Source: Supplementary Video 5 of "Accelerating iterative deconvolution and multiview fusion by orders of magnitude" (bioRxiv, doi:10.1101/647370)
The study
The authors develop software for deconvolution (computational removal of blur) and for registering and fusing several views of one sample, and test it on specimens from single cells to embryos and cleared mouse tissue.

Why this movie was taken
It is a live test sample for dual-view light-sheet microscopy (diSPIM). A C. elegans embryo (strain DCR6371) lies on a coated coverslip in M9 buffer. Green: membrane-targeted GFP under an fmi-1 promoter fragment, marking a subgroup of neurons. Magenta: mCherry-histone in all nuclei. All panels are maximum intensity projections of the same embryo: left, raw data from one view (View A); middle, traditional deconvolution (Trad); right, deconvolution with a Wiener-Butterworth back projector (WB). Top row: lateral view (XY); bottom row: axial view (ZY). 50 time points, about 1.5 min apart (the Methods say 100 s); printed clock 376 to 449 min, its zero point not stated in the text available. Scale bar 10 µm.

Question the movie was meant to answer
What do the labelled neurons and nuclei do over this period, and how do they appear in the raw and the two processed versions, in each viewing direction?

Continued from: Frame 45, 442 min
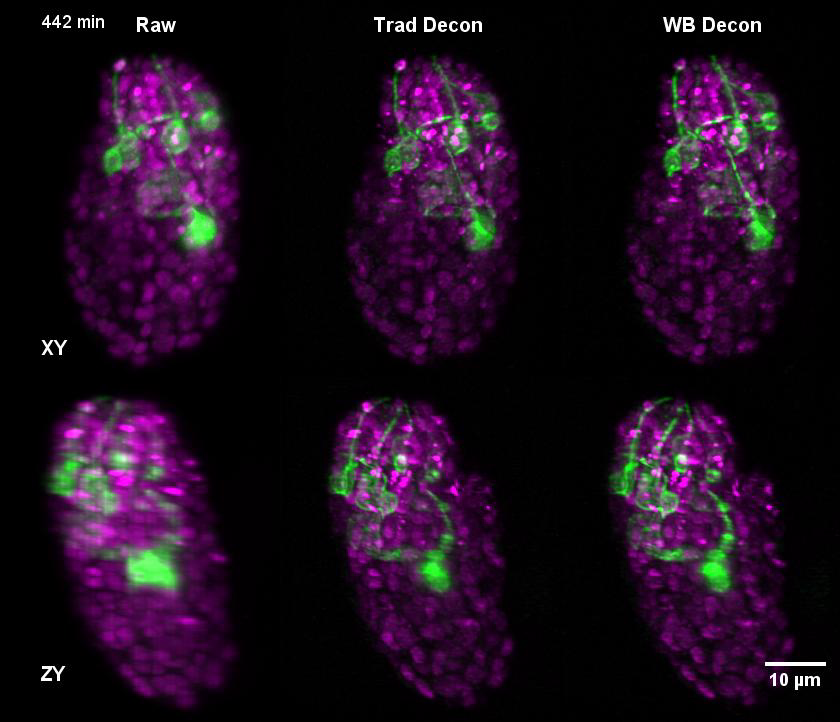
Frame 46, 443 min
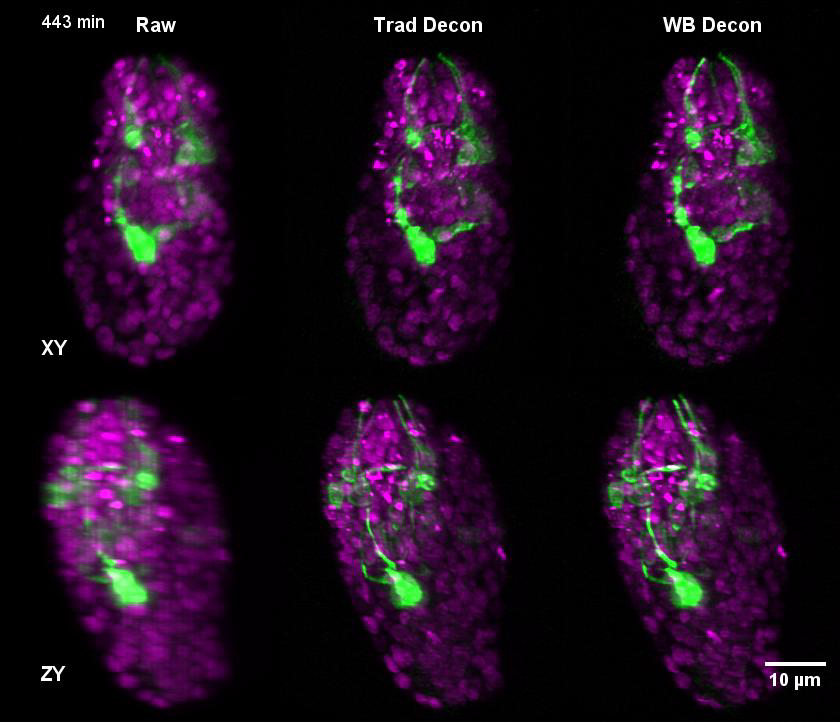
The embryo rolls back: the bright neuron returns about 10 µm sideways in the lateral view and 4-5 µm in depth, to within about 2 µm of its 440-min place, and the head looks much as it did then. The large turn at 442 min was therefore mostly reversed within one interval. That back-and-forth motion inside a nearly fixed outline is much too fast for migration and fits alternating body-wall muscle contraction and relaxation.

The roll tests the bridge between the left and right head neurons. It was clear in the lateral view at 442 min; now it is a faint arc there but a continuous strand several micrometres long in the axial view. Appearing from both directions makes chance overlap of strands unlikely and favours axons crossing in the forming nerve ring, though one crossing axon cannot be told from two that meet.

The bright neuron's sideways strand now leaves near the base of its forward process and, in the axial view, hooks forward as a thin thread. That looks more like a neurite than the cell border I suggested at 442 min, although a closely attached neighbour remains possible. Strands still reach the nose.

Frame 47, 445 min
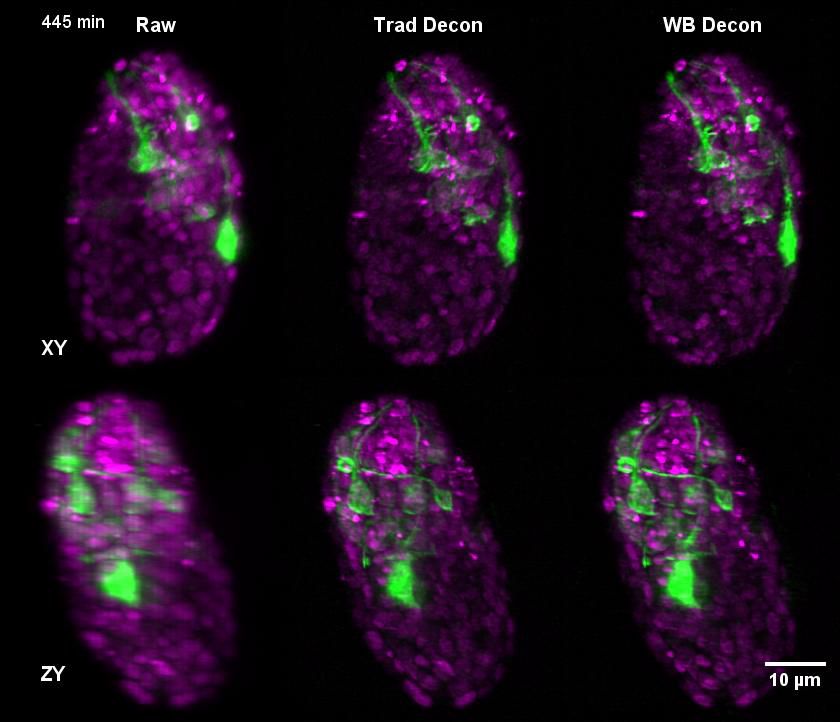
The embryo makes another, even larger turn, so its muscles, probably still contracting in bouts, are rolling the body inside a nearly fixed outline. In one interval the bright neuron moves about 14 µm sideways to the body's edge in the lateral view, with little net depth change. The head groups also change places, but their identities cannot be followed across one interval, so the angle of the turn is unknown and head and trunk may not turn equally.

The turn supports the midline crossing: a thin strand now spans roughly 14 µm in the axial view, visibly linking labelled cells on both sides. It looked shorter at 443 min, but the new angle could account for that without growth.

The bright neuron, now spindle-shaped in profile, sends its forward process along the body's edge, as a longitudinal axon would. Its sideways strand can no longer be traced to the soma. The fine combs on one head neuron and ragged axial soma margin probably reflect movement during the scan, not filopodia.

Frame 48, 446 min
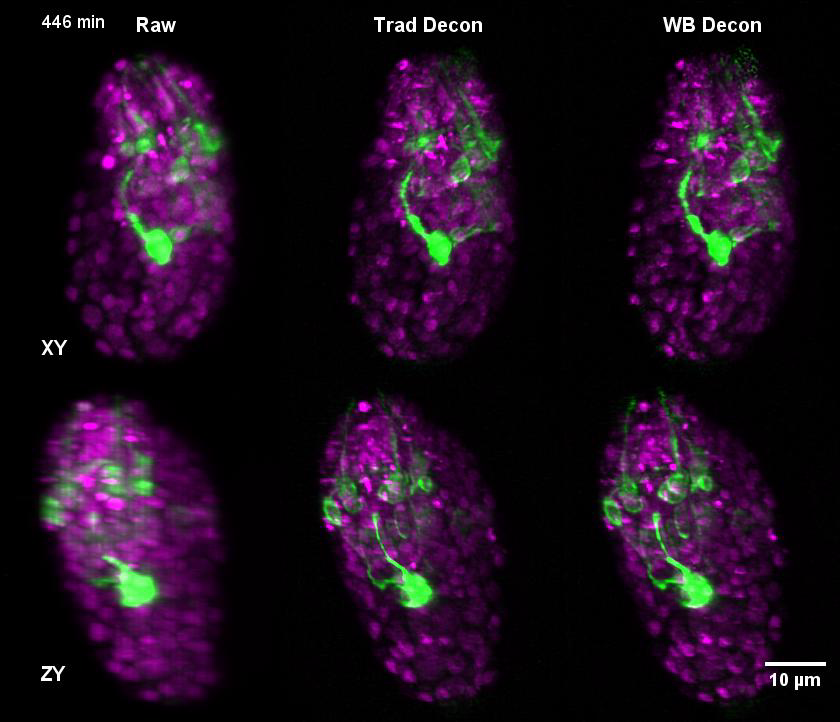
The embryo rolls back again, carrying the bright neuron about 12 µm inward from the body's edge in the lateral view with only about 2 µm of depth change. The neuron ends within about 3 µm of its 443-min place, so the body is again swinging out and returning, which fits muscle contraction and relaxation inside the eggshell rather than cell migration.

The forward process, nearly straight at 445 min, now has a thick proximal segment, a bend and a thin far part in both deconvolved views. It probably buckles because the neurite is slack and the head and trunk do not turn equally. The thick part may be a varicosity or part of the process seen end-on.

The sideways strand reappears, and beside the bright soma it includes a faint membrane outline around a separate nucleus. I now favour an attached neighbouring cell for at least that portion, rather than the branch suggested at 443 min. In the axial view, its thread still hooks forward, possibly as that neighbour's own neurite.

The midline bridge is no longer distinct, probably because of the new orientation rather than retraction. Strands still reach the nose.

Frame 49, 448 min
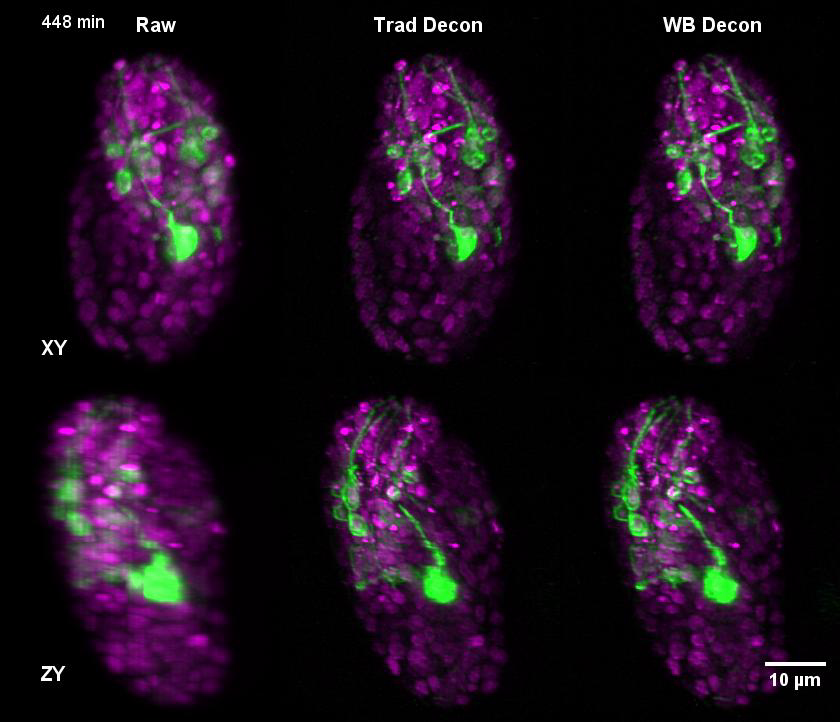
The embryo turns again, probably through continued muscle twitching, carrying the bright neuron about 4 µm sideways and 4 µm in depth while the body outline barely changes.

The neuron's forward process, sharply bent near the soma in the axial view at 446 min, now runs nearly straight there but kinks in the lateral view. The thick bead near its base is no longer distinct, so that was more likely a folded or end-on stretch than a lasting varicosity. The neurite apparently flexes without damage and still reaches the head cluster.

The left and right head neurons spread apart again, each with strands to the nose, and a straight strand about 7 µm long reappears between them. Its disappearance at 446 min was therefore probably a matter of orientation, which again favours axons crossing the midline.

The sideways strand is now reduced to a short lateral segment and a streaked axial patch, both separated from the soma. This further favours a neighbouring cell, although a thin link could be too faint or blurred by motion.

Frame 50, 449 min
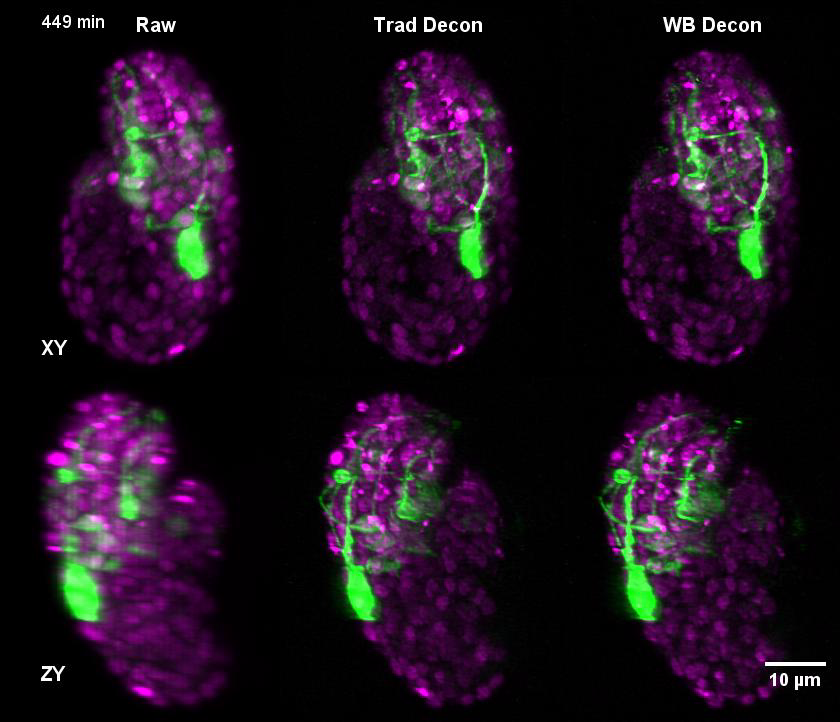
The embryo turns again, probably through muscle twitching, carrying the bright neuron about 13 µm in depth to the body's surface but only about 2 µm sideways. The cleft between the head and the folded tail, which the axial view already showed at 442 and 448 min, is now deep there and appears in the lateral view too. The turn has probably brought the fold into profile, although bending may also have opened it; one interval of elongation could not.

This angle makes the bright neuron's route clearest. Its forward process arcs about 14 µm along the body's edge and then, in the lateral view, appears to bend into the strand crossing the head. The axial view also shows a thin line crossing from near its front end. The bridge I assigned to left and right head neurons may therefore include this neuron's axon turning into the forming nerve ring, though it could merely touch or overlap another axon there.

The sideways strand reappears beside a faint, nucleated cell just ahead of the soma, again favouring a neighbour. Striped axial head somata probably moved during the scan.

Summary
A C. elegans embryo wires its nervous system while it changes shape. In this species, epidermal contraction folds and lengthens the body, neurons extend neurites, and body-wall muscle later starts to twitch. At 376 min, fmi-1 promoter GFP is faint and a probably ventral notch separates head from tail. A labelled head cell rounds up and divides by 397 min, and two more probably divide at about 416 and 419-421 min, so the reporter is on before the final neuronal shape appears and late divisions overlap with neurite formation. By 406-415 min, other labelled cells have thin processes and the tail folds against the ventral side. From 424 to 431 min, one neuron behind the head brightens strongly and its forward process advances, a head neuron sends a strand to the midline, and somata settle behind strands that still reach the nose, probably dendrites. From 433 min, abrupt displacements, probably twitches, turn the body inside a nearly fixed outline, often out and back within two time points. The neurites bend but usually remain traceable. A strand across the head, clear at 443 and 449 min, probably belongs to the forming nerve ring.

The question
Partly answered. The labelled neurons brighten, divide, shape their somata and show neurites (415, 434 min), then are carried around by body movements (443, 449 min). The nuclei show folding, rolling and condensed bodies, several probably dying cells; the divisions of labelled cells are read from membrane GFP, not histone. In the raw lateral view, somata and thick processes are visible; in the raw axial view, nuclei smear along depth and thin neurites mostly vanish. Both processed versions separate nuclei and reveal the nose strands and the midline crossing, best at 443 min. I saw no consistent biological difference between Trad and WB, whose GFP images are nearly the same (correlation 0.93-0.98). After 433 min, movement within and between scans prevents reliable measurement of growth or cell tracking, and projections leave some contacts ambiguous.

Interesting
The superficial dorsal soma recedes from about 5 to 7.5 µm behind the head pole while its strand stays at the nose (421-431 min). This could mean a dendrite is drawn out from an anchored tip, as known for amphid neurons (PMC6400498). I am moderately sure: the recession is steady and precedes the twitching, but slow head rotation could contribute. Labelling the tips in 3D, or removing the anchoring protein DYF-7, would test it in those cells.

Neurites buckle, straighten and reappear across large turns (440-449 min), so they probably have slack and firm attachments. I am fairly sure they flex, less sure why. Paralysed embryos, such as unc-54 myosin or stronger muscle mutants, would show whether twitching changes neurite length or breakage; β-spectrin (unc-70) mutants would test their resilience.

The bright neuron's forward process seems to turn into the head-crossing strand (449 min), possibly entering the nerve ring along an existing axon. I am unsure, because strands may overlap. Labelling this neuron alone, identifying it by lineage and imaging a paralysed embryo would separate growth from a changed view.

